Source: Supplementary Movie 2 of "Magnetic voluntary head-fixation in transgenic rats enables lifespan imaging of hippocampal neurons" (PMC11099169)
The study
The authors built a magnetic mount with no moving parts into which a freely moving rat can insert its head-plate, and which it can leave at will, and combined it with two-photon imaging. The rats are transgenic (Thy1-GCaMP6f): GCaMP6f is a calcium sensor, brighter when calcium rises. Hippocampal CA1 is viewed through an implanted glass-bottomed cannula.

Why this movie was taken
To show two trials of an odor-guided navigation task, in which the odor given during fixation indicates the rewarded maze location. Upper left (CH1): camera on the head-fixation site; scattered infrared light shows when the imaging laser is unshuttered. Lower left (CH3): presumably an overview of the apparatus. Right: raw, not motion-corrected calcium movie of a wide view of CA1 pyramidal cells, present only during imaging; a colored square marks odor delivery (1 s by protocol). Choice doors lead left and right to the maze. Imaging is typically 30 Hz, field about 600 × 600 µm; playback speed and scale for this clip are not given.

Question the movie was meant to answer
How does the animal behave at the mount and in the task, and what does the CA1 signal look like during fixation?

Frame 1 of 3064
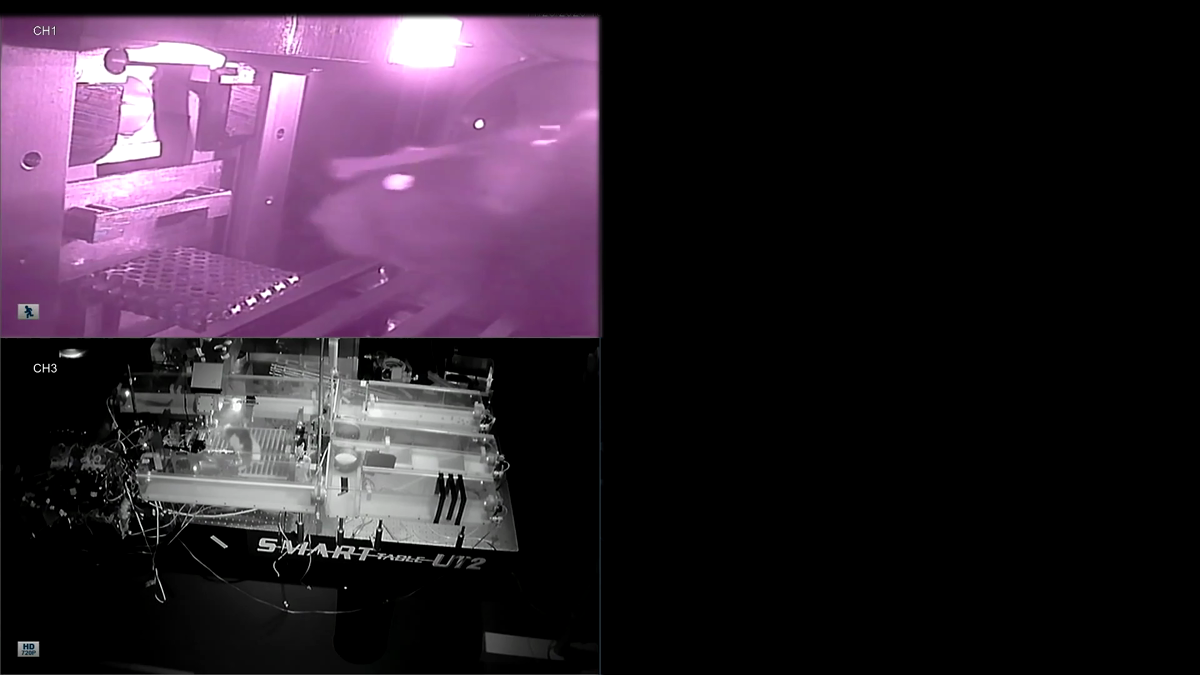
The system is a freely behaving rat whose hippocampus can be imaged only while the animal chooses to hold its head-plate in the magnetic mount. CA1 pyramidal cells receive input from CA3 and entorhinal cortex, and in other work they fire for places, odors and moments within a task. Their spikes and bursts open voltage-gated calcium channels, and Thy1-driven GCaMP6f turns the calcium rise into fluorescence that outlasts the spikes, typically by hundreds of milliseconds. The transients therefore report recent firing, not single spikes with millisecond timing. The cannula gives optical access to these deep cells.

The task asks the rat to sample an odor during fixation, then leave and carry that information through a choice door to the matching reward site. The experiment can thus probe CA1 around the cue, whereas the maze run itself goes unimaged.

At the moment the rat is unfixed, between imaging periods: the mount stands empty, and the animal's head, blurred probably by movement, is outside it with the snout toward the opening. The overview shows what is probably its body on the barred floor nearby. The calcium panel is blank because no imaging is under way, so it says nothing about whether CA1 is silent. The rat may be about to enter, but one frame cannot establish its intent.

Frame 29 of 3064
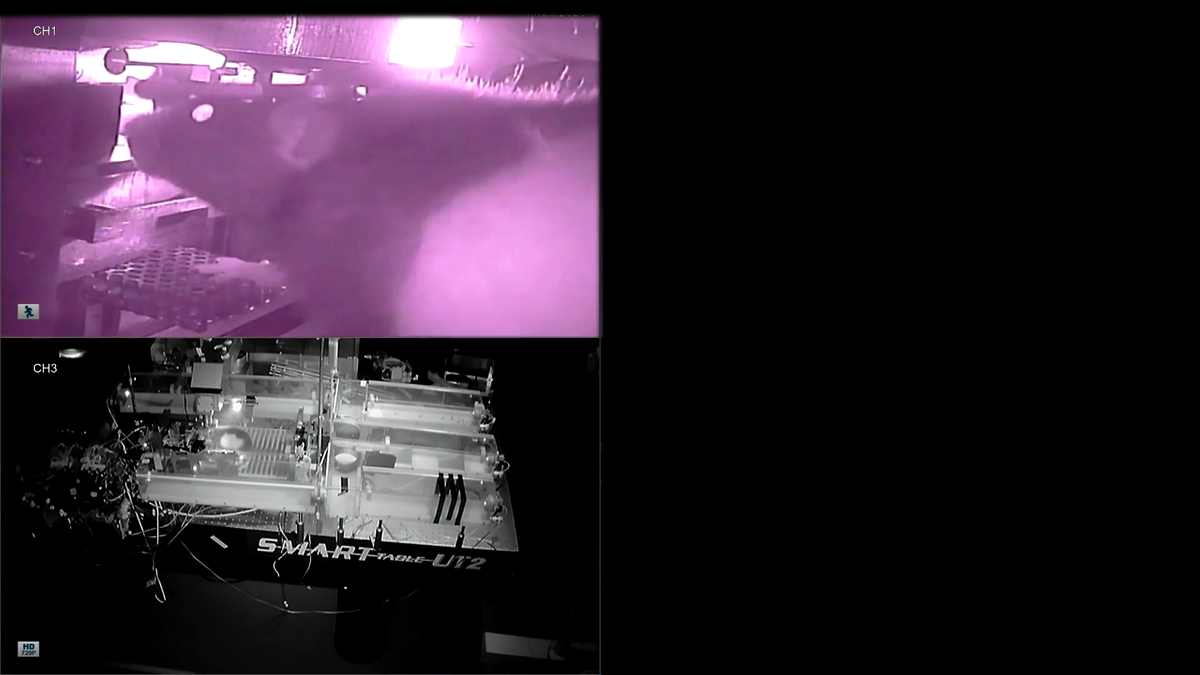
The rat is now inserting its own head into the mount, so the guess that it was about to enter is borne out. It comes in quickly, slows with its snout at the opening, then pushes forward again while lifting its head, bringing the plate on its skull up toward the overhead mount. By the end a forepaw rests on the perforated platform, bracing the forequarters.

This slow, corrected final approach looks like trained, self-paced docking. The rat probably aligns the plate using neck proprioception, balance and whisker or head contact, driven by expected reward, with the magnets helping to seat it only at close range. The pause could equally be ordinary sniffing or hesitation.

Seating is not yet evident, and the calcium panel is still blank. In other work CA1 shows theta-paced firing during such active approach, but here that activity goes unrecorded: the method sees CA1 only once the head is held still.

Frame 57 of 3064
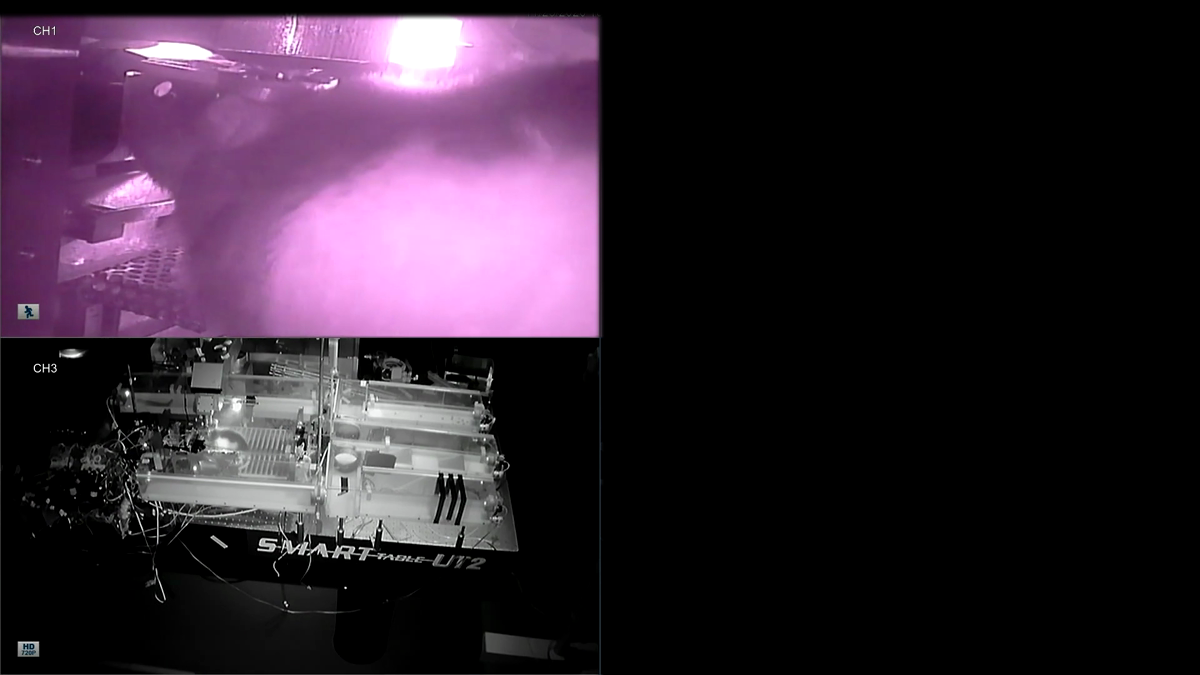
The rat now completes the insertion and its head comes to rest, probably because the head-plate has met its stop in the mount. The head first rises while moving forward. It then stops rising and slides only forward, and finally the eye holds almost the same position while the pale-furred trunk keeps advancing behind it. This suggests the plate is being guided along the overhead mount and then held, with the neck and back taking up the remaining forward push. Magnetic attraction probably helps hold the plate, but the rat could also be pressing it there with its own legs and neck, and these frames cannot separate the two.

Stopping the skull while the body can still adjust is what two-photon imaging needs, since even micrometre shifts displace CA1 cell bodies. No laser scatter or calcium image has appeared, so imaging has not begun. Stable fixation is probable but not yet proven.

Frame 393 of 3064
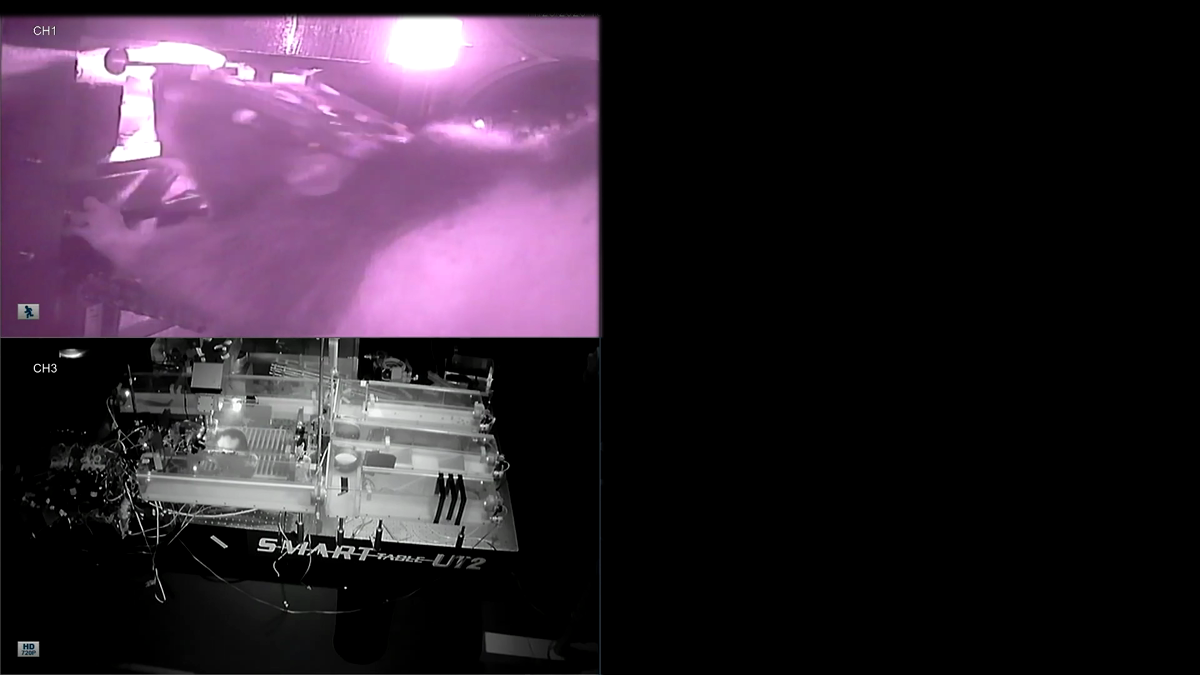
The rat holds itself in the mount through odor sampling, then pulls free as the choice doors open, so the fixation that was only probable is now supported. Its eye keeps nearly the same position while a forepaw reaches forward and the trunk shifts, which means the skull is decoupled from posture. Laser scatter marks imaging before, during and after the odor.

CA1 firing looks sparse and turns over within seconds. A bright probable soma and an elongated profile, possibly a dendrite, are already lit when imaging starts and fade before the odor, so they probably fired around docking. A few other spots flare during odor delivery and fade. This fits odor responses, but one trial cannot separate odor from time. The whole field brightens slowly, by about a tenth, with no clear step at odor onset. In other work, cue-driven interneuron inhibition lets only a minority of pyramidal cells fire (PMC12411278).

After imaging stops, the rat eases its head down and back while still in the mount. The pivoting arm at the near door then swings and that doorway clears, and the head withdraws fully, exposing the head-plate. The rat therefore starts unloading the mount before the doors move; the open route probably triggers the final exit. Any odor memory must now be carried unimaged.

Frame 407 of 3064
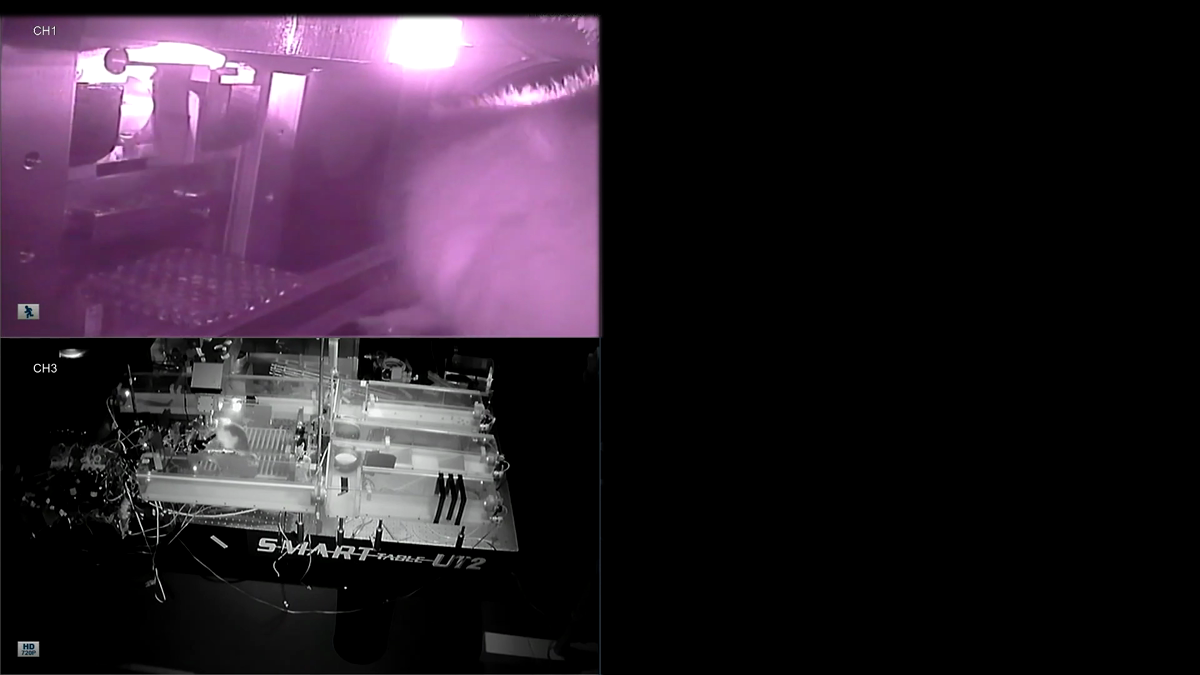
The rat now turns withdrawal into a full retreat, changing from a braced, head-held posture to whole-body movement. Its head slides back first while a forepaw still reaches onto the platform; then head and paw both clear the mount. The head is soon out of view, leaving a rounded pale flank, and in the overview the dark hood swings to a new side of the body. The rat is probably bending its trunk to turn away from the mount. It meets no visible hitch, as expected because magnetic pull falls steeply with distance.

Brainstem and spinal circuits probably coordinate this stepping and steering. The freed head also restores vestibular signals of self-rotation, which in other work update head-direction and hippocampal spatial codes. Any such CA1 change goes unrecorded here.

The rat remains on the barred floor, not visibly through a choice door, so neither its choice nor its use of the odor can be read yet.

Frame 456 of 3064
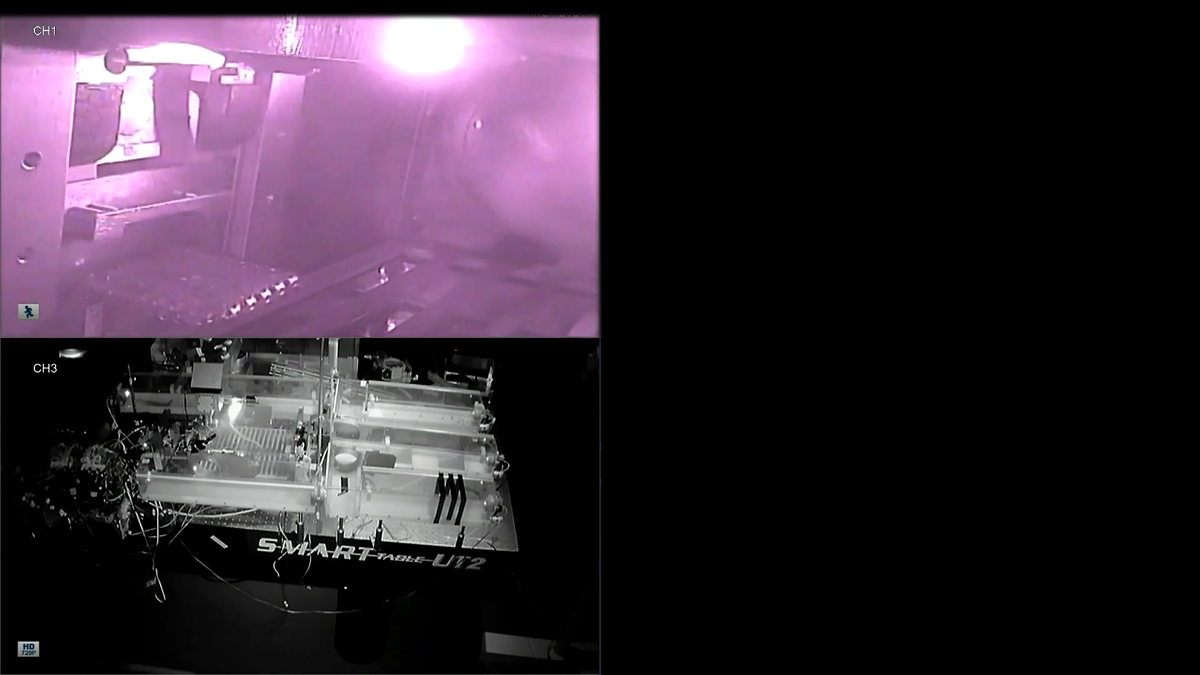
The rat finishes its turn and probably starts leaving the fixation area, so the odor-to-location decision may now be turning into movement. In the overview its dark hood disappears first, the pale trunk then stretches along the far side of the barred floor, and by the end a thin, curved line, probably the tail, trails behind over the bars. That order suggests the head is leading the body out on that side. At the mount, the flank first looms closer, probably the trunk swinging past, then thins away, leaving the mount empty.

In other work, prefrontal–hippocampal interactions help hold a cue until action, and CA1 can encode the upcoming path; neither is measured here, with imaging off. The brighter mount reflects infrared illumination redistributing as the fur moves, not fixation. A choice door crossing is plausible but not clearly visible, and whether the choice is correct remains unknown.

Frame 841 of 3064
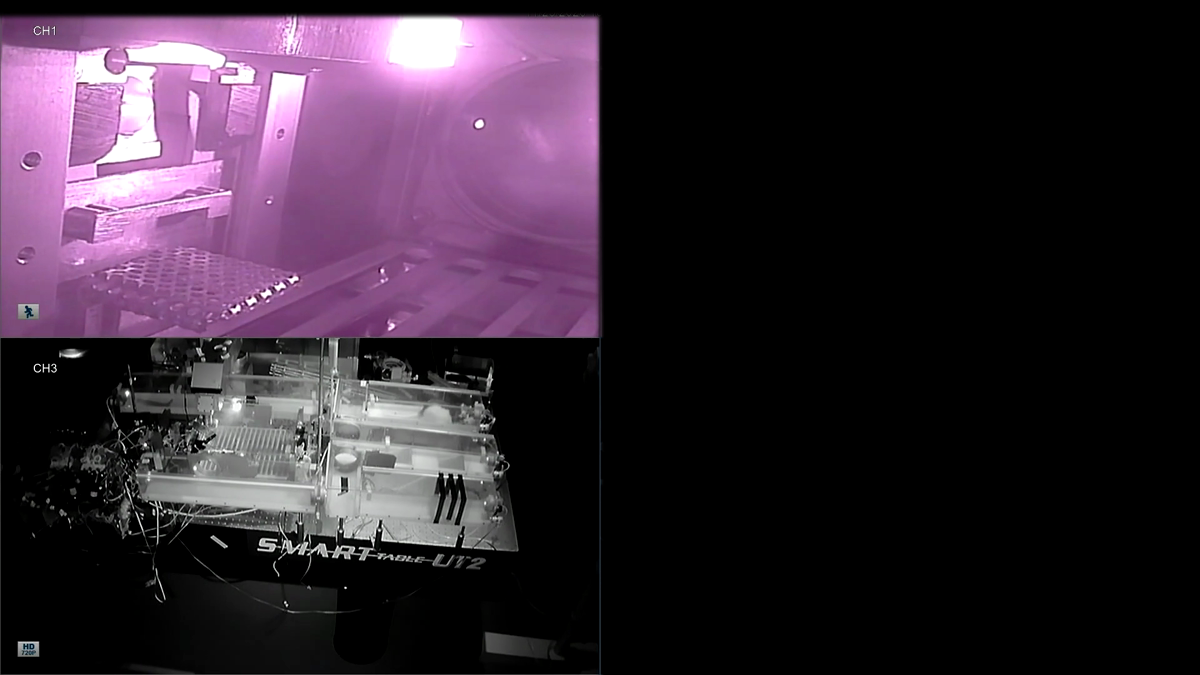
The rat has turned its choice into action: it leaves the fixation chamber on the far side, runs the length of the far maze arm and stops at its end, so the door crossing suspected earlier is now supported. Its pale trunk first passes beside the divider, then appears well along the arm with the dark hood leading. After this quick run, the trunk stays rounded and nearly in place at the arm's end for most of the interval, while the mount stands empty.

Such a long stop suggests drinking at a reward port, which would mean the odor memory guided a correct choice. Searching an unrewarded port could look similar, and no reward is visible, so the outcome remains unproven.

In other work, stopping to consume shifts CA1 from theta toward sharp-wave ripples, which can replay the recent path, while dopamine reports reward and reinforces the choice. Imaging is off here, so none of this can be seen.

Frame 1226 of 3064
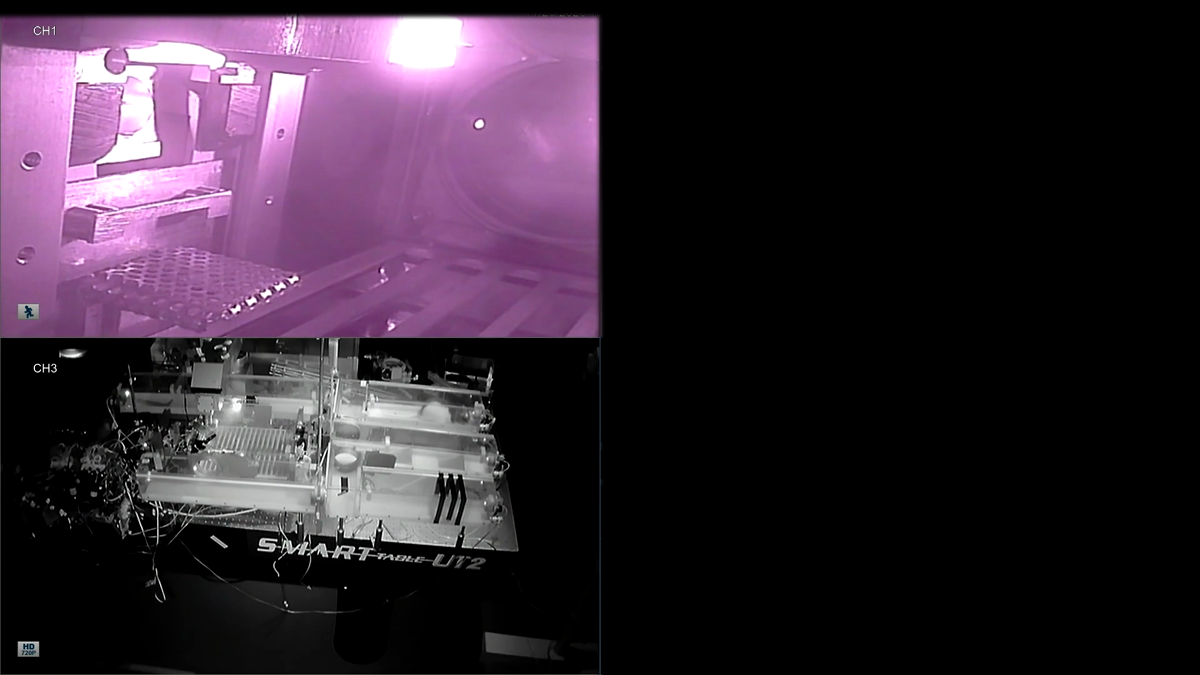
The rat stays at the end of the far arm throughout, its rounded trunk barely shifting while the mount remains empty, so locomotion has stayed switched off well after the run ended. This persistence favours drinking over a brief check of an unrewarded port, since a rat that finds nothing usually leaves soon. However, grooming, resting or waiting behind a closed door would look alike from here, and neither licking nor a reward is visible.

If it is drinking, a brainstem rhythm generator is probably driving the tongue while the body stays still, and the reward keeps the animal in place. The trial's outcome is therefore still only probably correct. The rat shows no sign yet of returning to fixate again. That return will be its own choice, so the gap between CA1 imaging periods depends partly on how long it remains at the port.

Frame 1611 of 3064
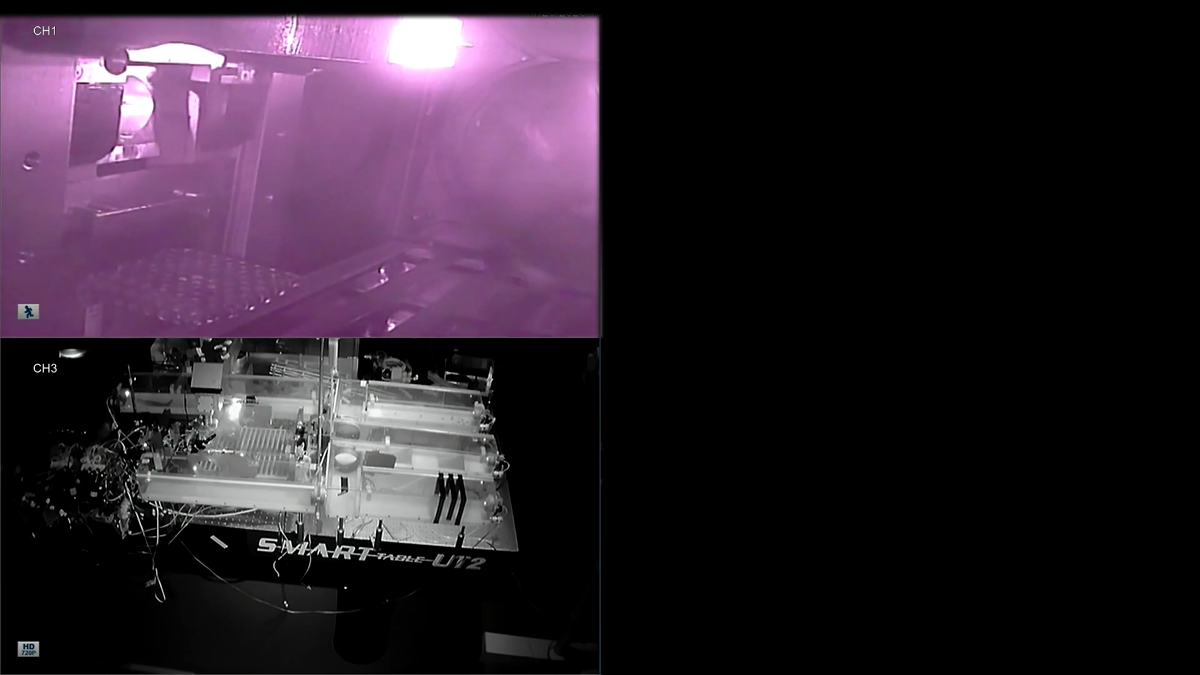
The rat ends its long stop and comes back from the far arm into the fixation chamber, switching from probable reward-taking to starting another trial. It turns round at the arm's end, runs along mid-arm with the dark hood leading, slows beside the divider, then continues down the corridor beside the chamber. Its head and implant then come through the round far doorway, so it returns by the door it left through. The long stay followed by a purposeful return fits a finished drinking bout and weakens the idea of simple resting, although reward is still unseen and the slowing at the divider could be sniffing or a passage that is hard to negotiate.

The mount dims strongly as the rat's body blocks the infrared lamp, but no head is in the mount. With the calcium panel blank, this dimming is not a fixation signal.

Learned reward value probably drives the return through striatal and dopamine circuits. In other work, CA1 place cells are often direction-selective, so the homeward run could engage a different ensemble from the outward one, unrecorded here.

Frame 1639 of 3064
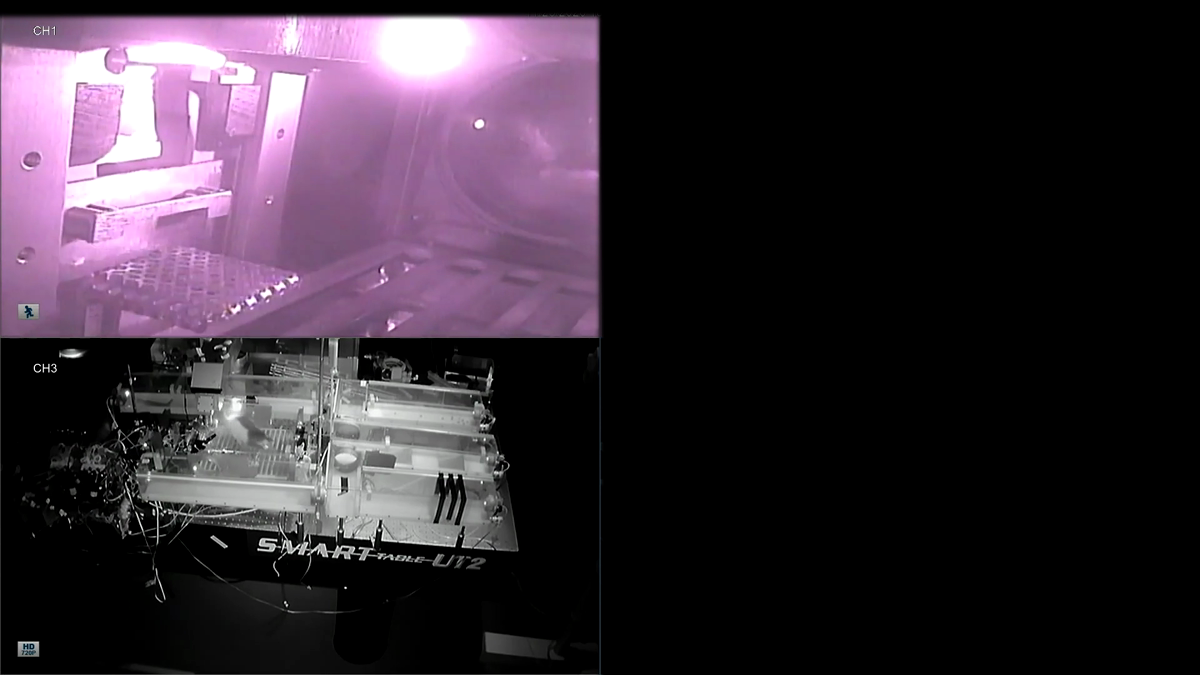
The rat completes its entry through the far doorway and walks head first across the chamber, away from the mount. A broad pale flank sweeps past and withdraws, and the mount brightens again once the body stops blocking the infrared lamp. In the overview the pale hindquarters lie by the far wall, while the dark hood and the glinting implant point diagonally toward the maze side and the near wall. The rat is therefore not lining up to dock.

Entering the chamber and docking are thus separate steps: coming in through a side door leaves the animal facing across the chamber, so it must still rotate its body before it can align the plate. It may simply be carrying on along its entry path or inspecting the opposite side. In other work, head-direction and place signals update through such turns, and familiar walls probably help it orient here.

No head is in the mount and the calcium panel is blank, so a second fixation has not begun and CA1 remains unobserved.

